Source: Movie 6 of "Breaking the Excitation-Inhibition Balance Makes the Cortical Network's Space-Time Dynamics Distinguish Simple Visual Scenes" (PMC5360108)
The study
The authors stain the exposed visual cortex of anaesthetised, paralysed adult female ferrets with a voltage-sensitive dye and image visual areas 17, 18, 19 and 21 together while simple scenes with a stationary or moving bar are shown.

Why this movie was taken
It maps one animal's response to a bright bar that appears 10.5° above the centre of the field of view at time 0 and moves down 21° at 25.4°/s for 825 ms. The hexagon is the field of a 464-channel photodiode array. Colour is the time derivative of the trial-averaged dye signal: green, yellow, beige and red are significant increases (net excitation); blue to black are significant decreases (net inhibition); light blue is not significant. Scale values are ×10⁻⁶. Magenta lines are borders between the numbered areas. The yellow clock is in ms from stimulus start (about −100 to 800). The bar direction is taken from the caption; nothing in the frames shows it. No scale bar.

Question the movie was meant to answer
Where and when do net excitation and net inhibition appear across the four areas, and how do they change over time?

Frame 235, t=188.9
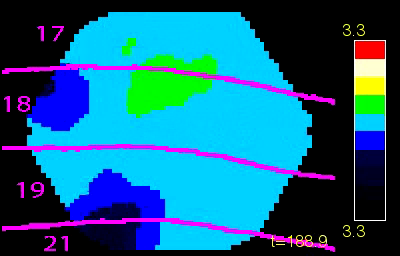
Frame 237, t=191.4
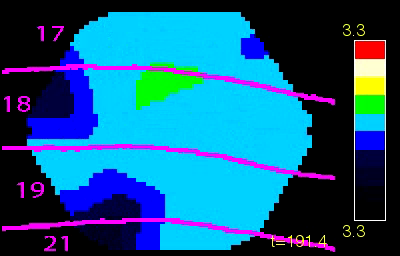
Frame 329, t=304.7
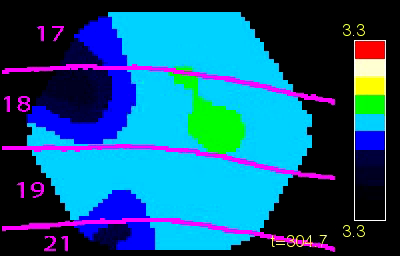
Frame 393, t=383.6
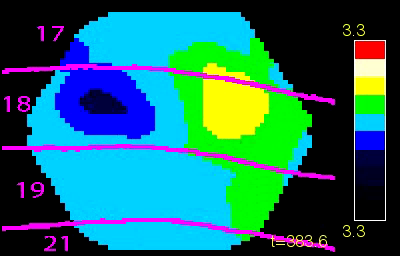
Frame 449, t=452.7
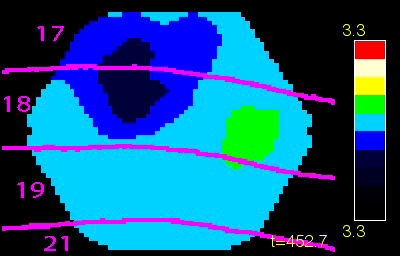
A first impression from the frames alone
The second depolarisation holds one place for about 90 ms ahead of the bar, then strengthens and moves. Seen: the larger excited spot in area 18 appears at about 250 ms. By eye, its centre stays at nearly the same place at 260, 285, 305, 310 and 337 ms, although its outline grows and shrinks. The bar moves about 2° over that time. The spot strengthens from about 352 ms and only then shifts along the bar's path (364, 384, 413 ms). A front that followed the bar or spread along horizontal axons should have drifted. Known from other work: depolarisation can run about 8° ahead of a moving bar in ferrets (PMC3691547). Guess: neurons coding a future bar position are held in a slowly depolarising state, by patchy horizontal axons or feedback, until thalamic drive arrives. Growth of the 17/18 fall toward the spot up to about 344 ms might also pin it from behind. The alternative is a fixed local patch with wide receptive fields.

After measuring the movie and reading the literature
Excitation waits at one spot before moving on
As a bar approaches the centre of view, a weak second rise of excitation in one ferret's visual cortex stays for about 90 ms at one spot, probably the one mapping the centre of view, where the paper's averages already show such a rise; the cause of the wait is not shown.

The hold is real in this one animal's averaged map, but its cause cannot be tested here: there are no single trials, no unfiltered signal, no receptive fields at the spot and no other bar speed.

As a bar moves toward the centre of view, its cortical image should slide along the border of areas 17 and 18. The second patch of net excitation does not. From 255 to 344 ms its centre shifts 3 px or less net along the bar's axis, and 980 pixels stay excited almost throughout, where about 33 px or more was expected. It then moves off at 0.77 px/ms. The hold is not a slow build-up: the excited area peaks at 280 ms, falls more than fivefold by 324 ms and grows again. Two events happen at one place.

That place is probably at or close to the centre-of-view cortex. In Movie 4, where the bar starts at the centre, excitation begins 11-15 px away. Against this, the movies are not stated to be one animal, and the average centre zone in Figure 1B lies further left.

The duration is less telling than it looks. The authors smoothed with a 40 ms Gaussian, so one step of depolarisation appears as about 93 ms of net excitation. A simulated moving hump still drifts, so simple bar-following is rejected. A strongly responding patch does not pin such a hump either: its centroid still drifts 24-26 px. An early event at a fixed place is needed. The authors say a 12 ms filter gave the same results, which cautions against blaming the filter.

That early event is already in the source. Figure 1B plots, for this stimulus and seven animals, a hump near 290 ms, a dip and a later rise. The Figure 4 legend reports a second NEX in 7/7 animals spreading from this cortex. The companion paper reports depolarisation about 8° ahead, and spiking at the centre from 309 ms, inside the hold. Active holding of a future position is therefore not required, though it is not excluded.

What is left is the pause itself. In the six-animal Movie 15, 4 of 4 contours in 17/18 nearly stop from 236 to 334 ms and then run at 0.62-1.14 px/ms. None of 12 simple sums of a fading onset response and a moving hump reproduced that. Movie 7, with the opposite direction, holds only its core and only for about 50 ms. The clear pause is thus shown for one stimulus: one animal's derivative map and one group mean, not a count of animals. Harvey et al. 2009, which I could not open, may already show it.

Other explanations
1. Pure following of the bar, filtered: about 0.05. Simulated shift 33 px; observed net 3 px or less.
2. Active holding of a future position by patchy axons or feedback until thalamic drive arrives (first reader): about 0.15. For: on screen the bar is 4.1° to 1.8° above centre at 250-344 ms; PMC3691547 reports depolarisation and deep-layer firing about 8° ahead; Movie 15's pause is not reproduced by simple sums. Against: area falls more than fivefold by 324 ms; multiunit firing at the centre begins at 309 ± 6 ms, inside the hold; no test separates the inputs.
3. Pinned from behind by spreading inhibition: about 0.05. For: excited area shrinks while inhibited area grows, and recovers after the front stops. Against: one movie, no causal test, common drive would give the same.
4. Display artefact only (local dye gain, filter, threshold): about 0.1. For: the hold lasts about one filter width, and a gain patch slows apparent drift. Against: a gain patch alone leaves 24-26 px of centroid drift; Figure 1B's hump and Movie 15's pause are population means.

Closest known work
PMC5360108 (source, opened): nearest. Second excitation at centre-of-view cortex before the bar arrives, with its time course. Left as new: only the position-versus-time hold and the pause then catch-up of the front.
PMC3691547 (opened, passages): overlapping animals, same single-bar stimuli. Depolarisation about 8° ahead along the 17/18 border at 170-205 ms; centre site, downward bar: VSD onset 147 ± 28 ms, peak 483; multiunit onset 309, peak 436. Same: early depolarisation ahead of the bar. Differs: slender strip in VSD amplitude, no stationary spot or fall and second rise in the passages read.
PMC2936513 (opened, passages): model of cat VSD responses to moving squares; fast weak spread, gradual strong front. Differs: no hold in the passages read.
PMC4987378 and PMC3704783: abstracts only. Harvey et al. 2009, cited by both ferret papers, not found in the searches and not opened, so it could already show this.

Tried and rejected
- Moving hump blurred by the filter: drift survives.
- Gain patch times moving hump: slows but does not stop drift. This went against my first, simpler version of the explanation.
- Onset response plus moving hump as the cause of Movie 15's pause: not reproduced, 0 of 12.
- Repeated frames: none.
- Steady build-up: rejected, area falls then recovers.
- First tracking took border and text pixels as high levels; redone in a check. Colour levels in a check are numbered one lower than in a check and used a slightly different band of rows.
- Movie 15 in 19/21: 2 contours measurable, nearly still at 236-334 ms (0.06 and 0.10 px/ms) but after a large retreat (-0.9 to -1.1 px/ms), so not counted as support.
- Right-hand centroid slope -0.25 px/ms at 275-344 ms: loss of a side arm.
- Tracker control: motion is detected after 354 ms in this movie and after 390 ms in Movie 7.

